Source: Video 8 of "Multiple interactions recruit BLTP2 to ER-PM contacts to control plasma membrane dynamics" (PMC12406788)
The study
BLTP2 is a bridge-like lipid transfer protein anchored in the endoplasmic reticulum (ER). The authors use live imaging of human and monkey cell lines to ask where it forms contacts between the ER and other membranes, and what it does there.

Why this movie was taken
It follows macropinosomes in a live COS-7 cell expressing constitutively active HRas G12V, which stimulates macropinocytosis. Four panels: merge (top left); PM dye, CellBrite, magenta in the merge (top right); BLTP2^Halo, green (bottom left); GFP-PHplcδ1, a probe for the lipid PI(4,5)P2, blue (bottom right). Single channels are shown in grey. The dye cannot cross membranes and is added to the medium during imaging, so it should label a macropinosome formed earlier only if that macropinosome becomes open to the outside. Spinning-disk confocal, 8 s intervals; printed clock runs from 2.9 to 18.3 min. Scale bar 2 µm.

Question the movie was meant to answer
How do the PI(4,5)P2, BLTP2 and PM dye signals at a macropinosome change over time, and how are they related to each other?

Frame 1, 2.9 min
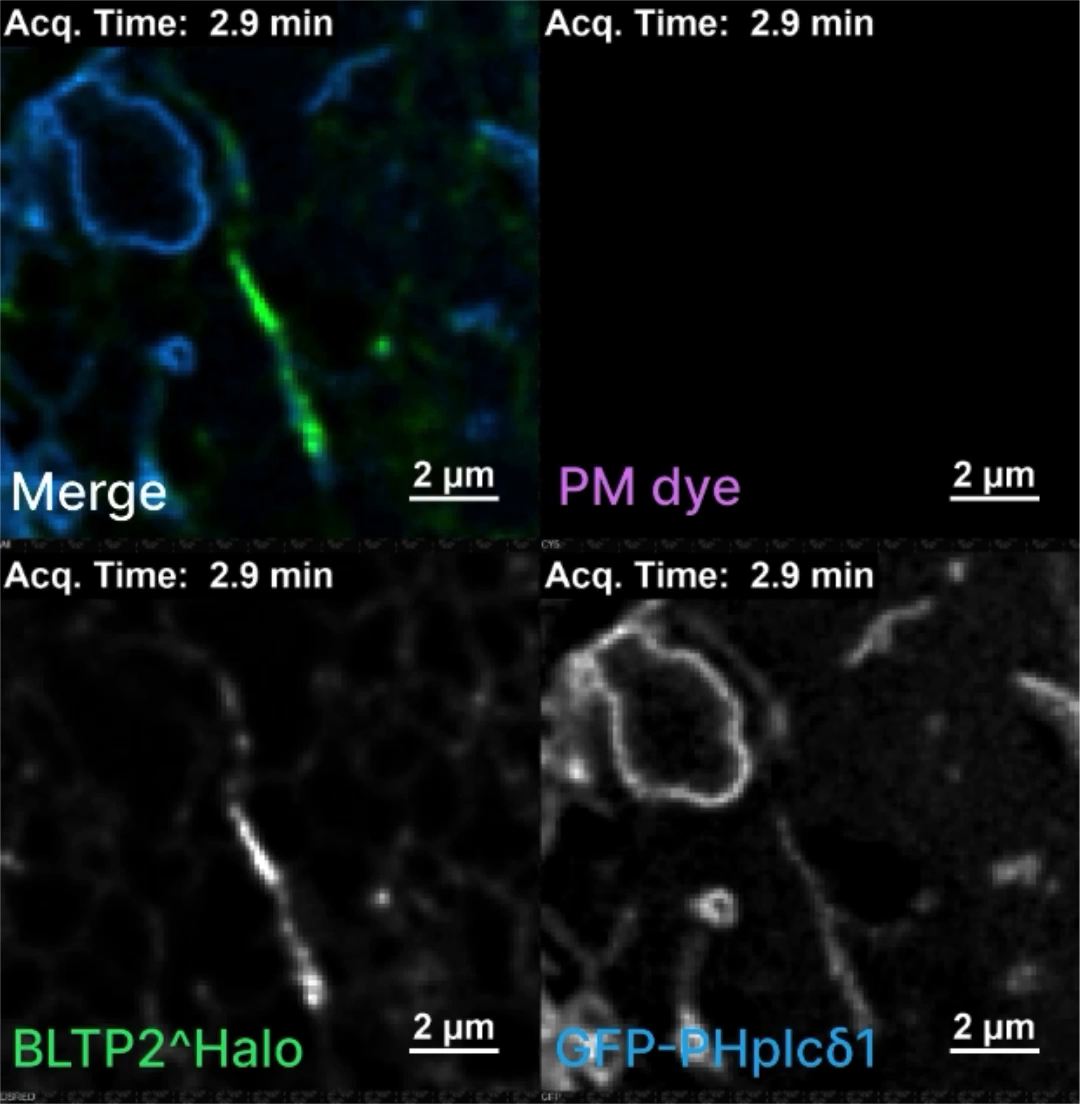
In this COS-7 cell, constitutively active HRas drives the plasma membrane to ruffle and engulf fluid into macropinosomes. The plasma membrane is rich in PI(4,5)P2, which recruits GFP-PHplcδ1. In other cells, macropinosomes typically lose this lipid soon after sealing, so the probe reports how plasma membrane-like a vacuole's membrane is. BLTP2 is anchored in the ER, and its long, groove-like structure is thought to carry lipids across ER contacts with other membranes. The experiment asks whether such contacts at macropinosomes follow PI(4,5)P2, and whether PI(4,5)P2 coincides with opening to the medium, which would admit the impermeant dye.

At present, a macropinosome about 3–4 µm across has a continuous PI(4,5)P2-positive rim but no obvious BLTP2 enrichment; a smaller vacuole looks the same. BLTP2 is faint across an ER-like network and concentrates instead in patches along a thin, PI(4,5)P2-positive line nearby, probably a tubular or folded plasma membrane invagination contacted by ER. PI(4,5)P2 alone therefore does not guarantee strong BLTP2 accumulation at this moment. No membrane carries dye, including those that look like plasma membrane, so the dye has probably not arrived. Its absence cannot yet show whether the macropinosome is sealed, newly formed or still connected to the surface.

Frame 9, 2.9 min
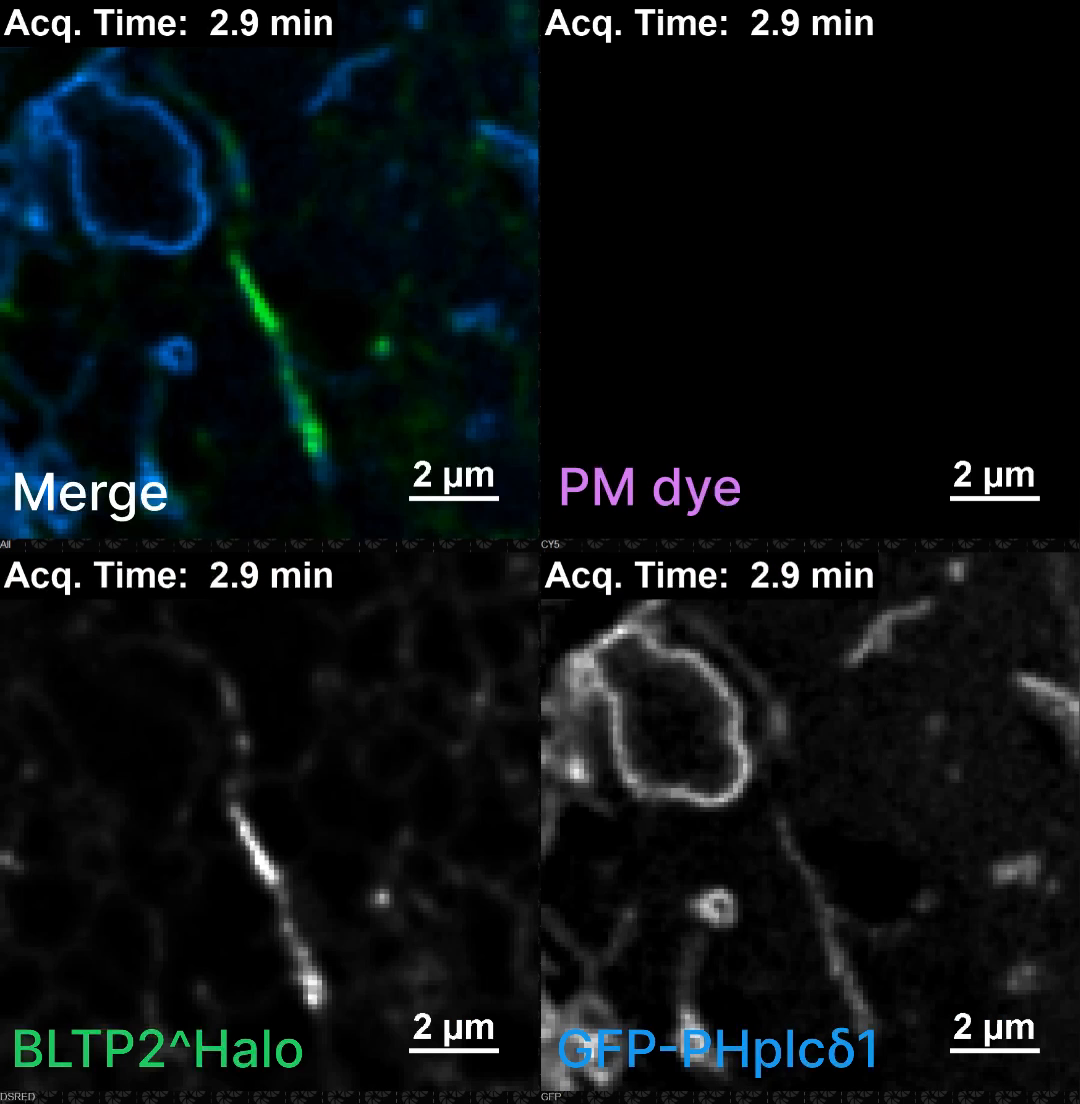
The cell has had no time to change: the clock still reads 2.9 min, and this is the same acquisition shown again. The macropinosome keeps its PI(4,5)P2-positive rim without BLTP2 enrichment, and BLTP2 stays concentrated along the neighbouring thin PI(4,5)P2-positive line. The match therefore says nothing about how stable the rim's PI(4,5)P2 or these presumed ER contacts are, nor about whether the macropinosome is sealed, since dye is still absent from every membrane. This remains the baseline for asking whether the rim loses PI(4,5)P2, gains BLTP2 or becomes accessible to dye, and in what order.

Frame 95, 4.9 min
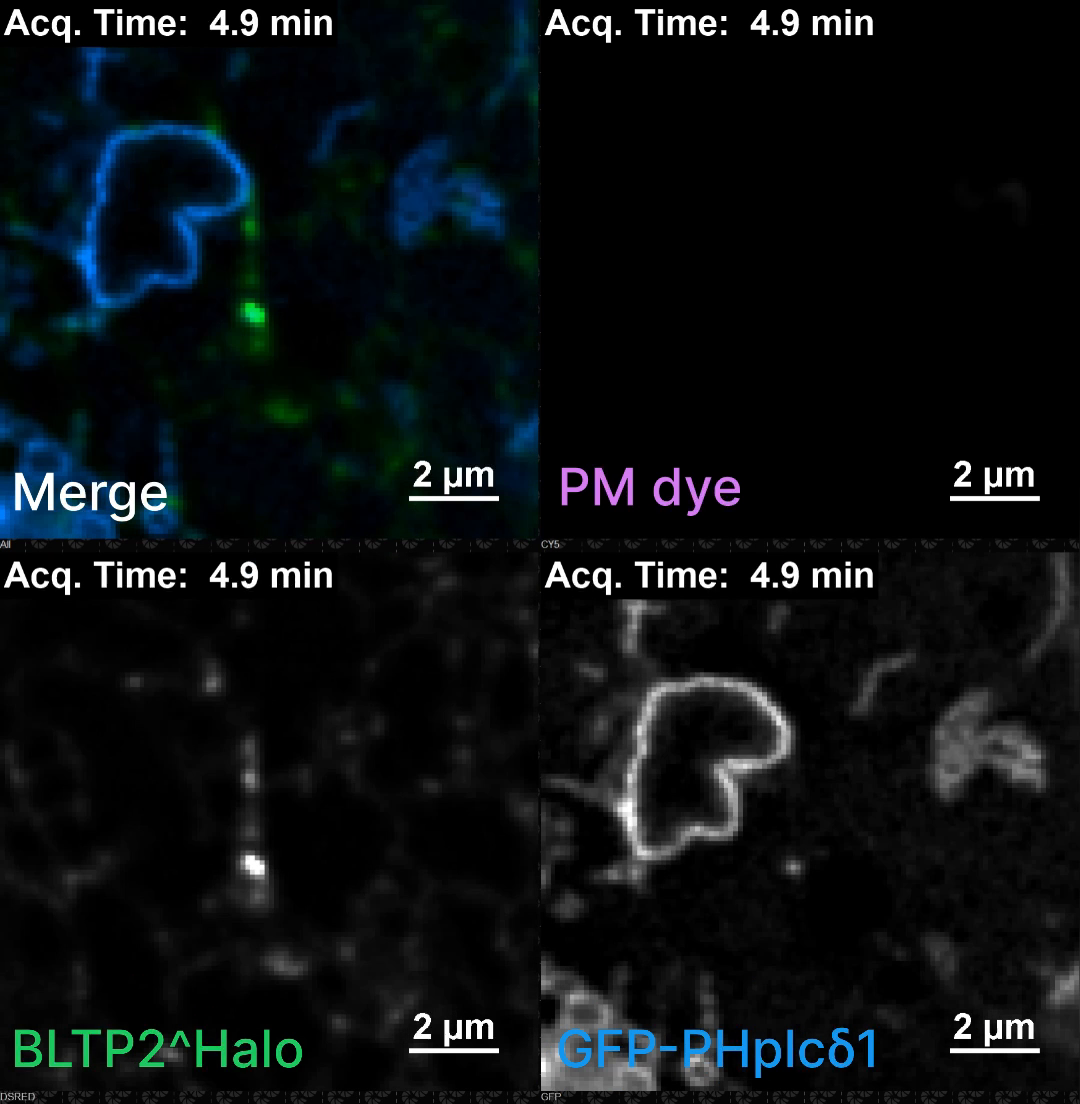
The macropinosome keeps its PI(4,5)P2 while its membrane buckles and it parts from neighbouring folds. Over two minutes the PHplcδ1 rim stays strong and continuous, but its outline folds into a deep cleft, suggesting a slack membrane with surplus area for its volume. A tangle of PI(4,5)P2-positive folds and a small vacuole press against one side at 3.4–4.2 min and have mostly gone by 4.9 min, so it may be pinching away from ruffles, or these folds may be leaving focus. Holding this lipid is unlike the immediate loss on closure seen in A431 cells (PMC2726762), so it may still be connected to the surface or have regained plasma membrane-like identity. BLTP2 still does not coat the rim.

The BLTP2 contacts on the neighbouring invagination shrink instead. The PI(4,5)P2-positive line fades from most of its length by about 3.4 min, and BLTP2 then gathers into one bright spot, with a weaker chain running up beside the macropinosome; a PHplcδ1 punctum remains at the spot. The fold is probably retracting or breaking up, with contacts persisting on its remnant, though it could also be leaving the focal plane.

A first trace of dye now appears on a PI(4,5)P2-positive patch away from the macropinosome, probably surface membrane. The macropinosome is unlabelled, but with dye only just arriving, this cannot yet show that it is sealed.

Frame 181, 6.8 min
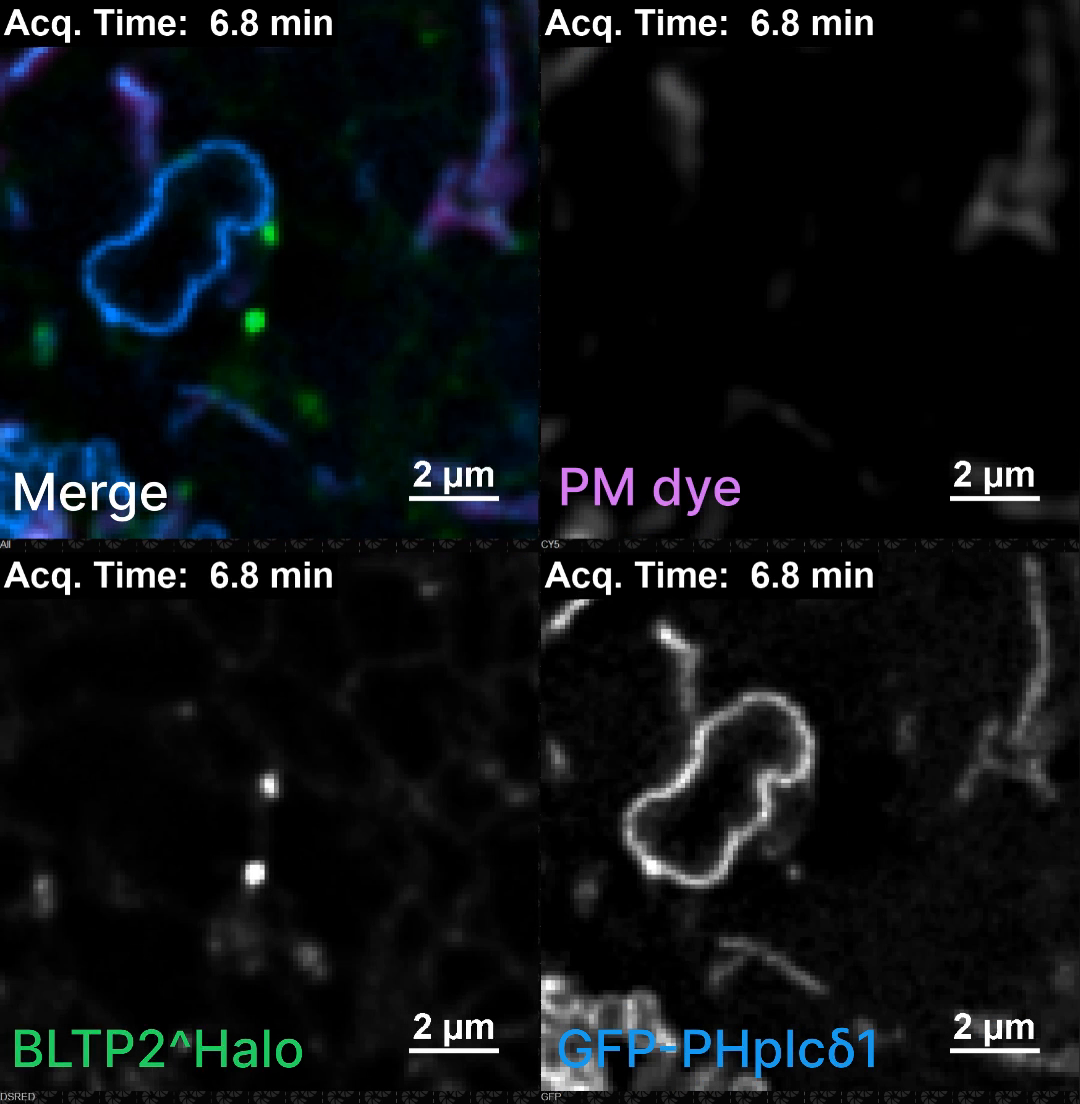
The macropinosome now looks sealed while its membrane still carries PI(4,5)P2. The last strands touching its lower corner are gone by about 5.8 min, leaving it free of the folds there. Over these two minutes the dye gradually labels several PI(4,5)P2-positive structures: a branched fold, a tubule reaching close to the macropinosome, and a thin fold below it. These are therefore probably surface membrane or invaginations open to the medium. The macropinosome's rim is brighter for PHplcδ1 than most of these, yet shows no detectable dye. This weakens my earlier suggestion of an open connection, though a very narrow neck could still slow dye entry. Retained or regained PI(4,5)P2 thus does not by itself mean openness. The membrane remains slack, its cleft relaxing into a waisted, elongated outline.

BLTP2 compacts from a spot and its weaker chain into two bright puncta. One abuts the macropinosome beside the cleft; the other keeps only a weak PI(4,5)P2 spot. They are probably contacts on invagination remnants, since BLTP2 still does not spread around the rim.

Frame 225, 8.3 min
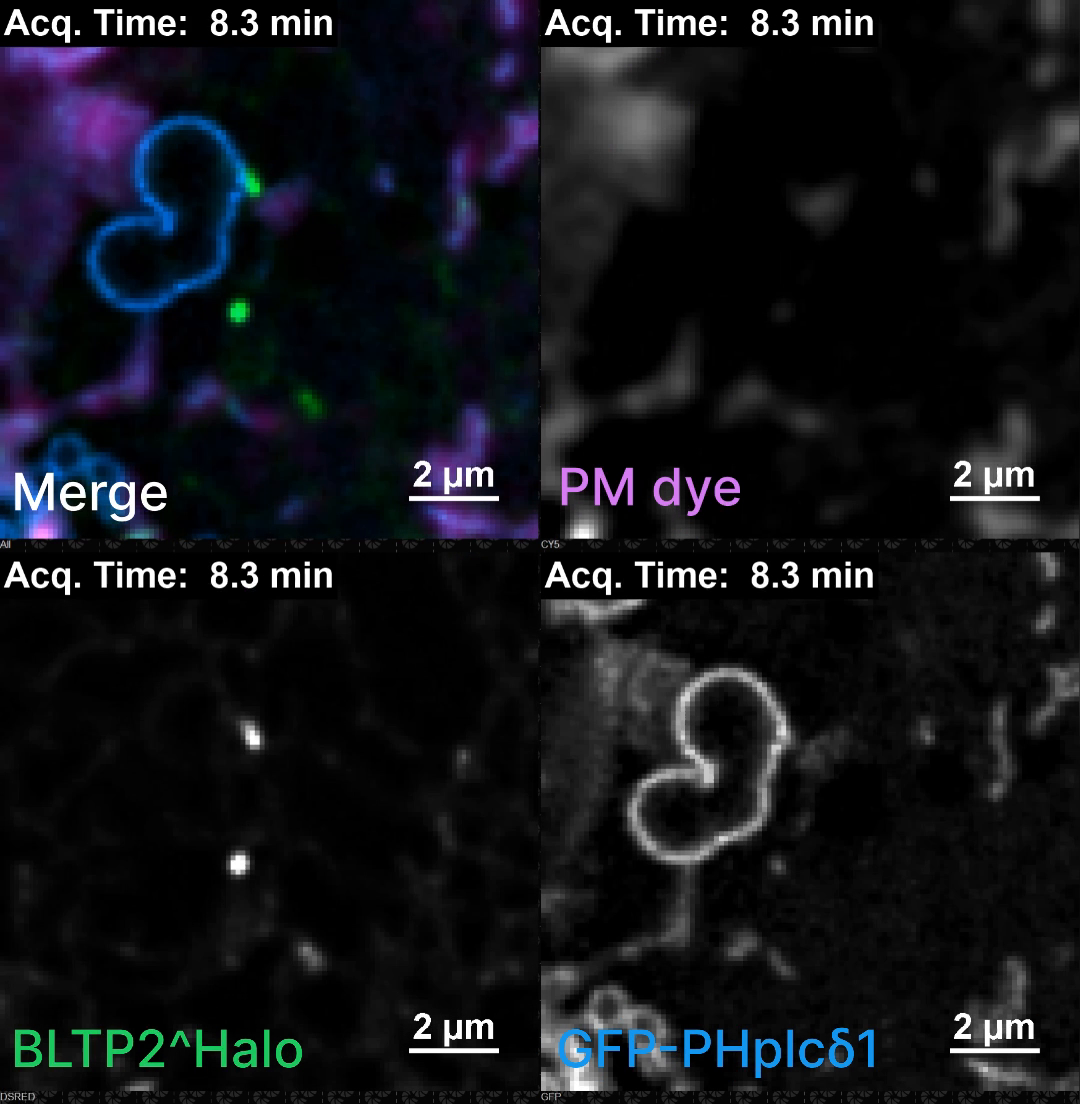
The macropinosome still behaves as a sealed, slack compartment, now against a much stronger control. Dye has brightened on surrounding PI(4,5)P2-positive membrane: a broad sheet beside it, probably a surface ruffle or fold, and branched invaginations, one reaching close to its lower edge. Yet its strongly PHplcδ1-positive rim stays dye-free even beside them, making an open neck less likely. The waist deepens on one side into a sharp cleft while the opposite side smooths, consistent with cytoplasmic forces bending surplus membrane.

The two BLTP2 puncta have now persisted for over two minutes. The distal one sits on a weak PI(4,5)P2 spot that now shows a trace of dye, supporting a remnant of an open invagination. The other elongates between the macropinosome and a small dye-positive patch, then lies against a PI(4,5)P2-bright corner of the rim. It may mark a thin tubule from the surface touching the macropinosome, but no connection or dye transfer is visible.

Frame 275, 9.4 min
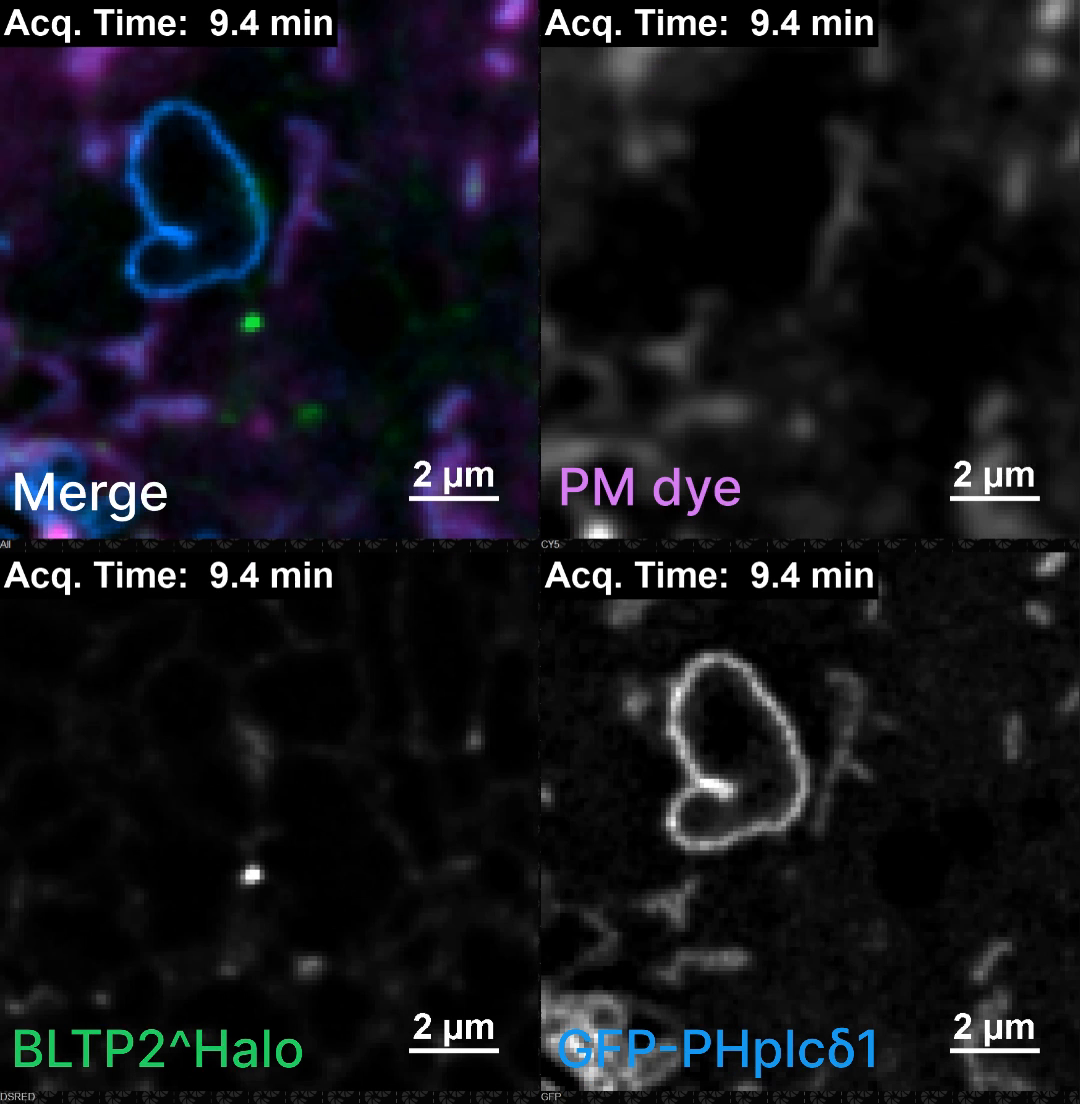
The macropinosome loses its one strong BLTP2 contact while keeping its PI(4,5)P2 and staying closed to the medium. The BLTP2 punctum at the rim dims within about half a minute into a diffuse patch, where the membrane briefly forms a pointed corner. By 9.4 min only a faint streak remains along that flank. The ER contact has probably dispersed, or its focus has left the optical plane. The distal punctum persists, although its weak PI(4,5)P2 spot is no longer clear.

The small dye-positive patch beside the macropinosome lengthens into a branched, PI(4,5)P2-positive fold running along its flank, probably an invagination of surface membrane. It carries no BLTP2 enrichment, so being open and PI(4,5)P2-positive is not enough to recruit it strongly. The rim remains dye-free beside this fold, further supporting sealing. The cleft closes until its two walls nearly meet, making PHplcδ1 look brighter there through membrane overlap rather than local lipid enrichment.

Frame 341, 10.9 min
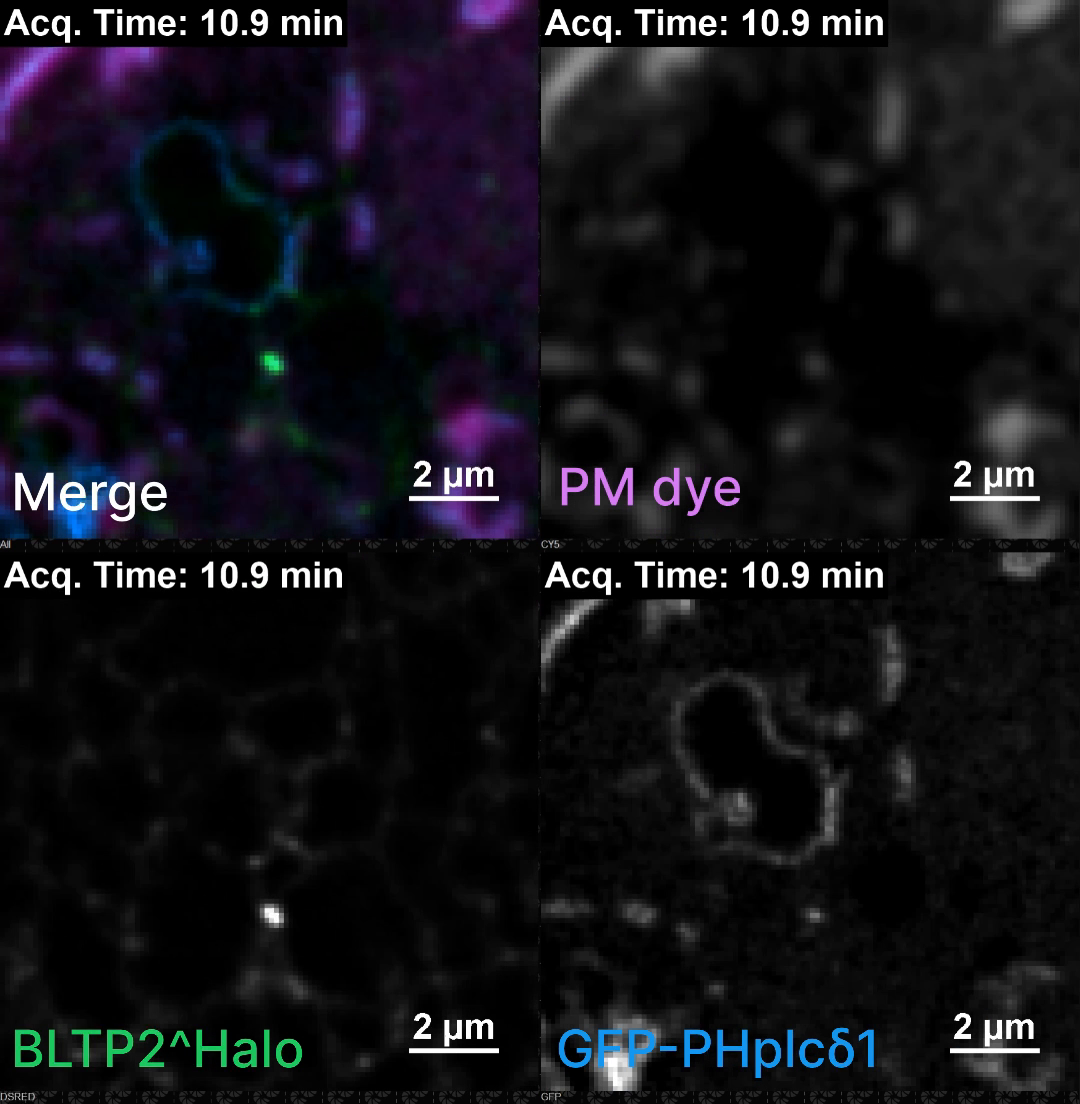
The macropinosome is now losing its plasma membrane-like identity: its PI(4,5)P2 stays high until about 9.9 min, then falls over roughly a minute to about a third, leaving a thin, faint PHplcδ1 rim. The loss is selective, because nearby surface membrane and invaginations keep their probe signal, and the rim stays sharp, so bleaching or defocus is unlikely to explain it. An inositol 5-phosphatase is the likely cause, though phospholipase C could contribute; nothing here reports either. In A431 cells PI(4,5)P2 falls as soon as the cup closes (PMC2726762), so this is either delayed maturation of a sealed compartment or late closure of a neck too narrow to admit visible dye. The rim stays dye-free, which favours the first. Its brighter flank is probably the dye-positive fold now pressed against it, not retained rim lipid.

BLTP2 does not rise while PI(4,5)P2 is falling fastest, but by 10.8–10.9 min faint spots mark the lower rim. They are new, since the earlier contact there had dispersed before the drop. The distal punctum persists, now coinciding with a clear PI(4,5)P2 and dye spot, so this contact probably still sits on an open invagination.

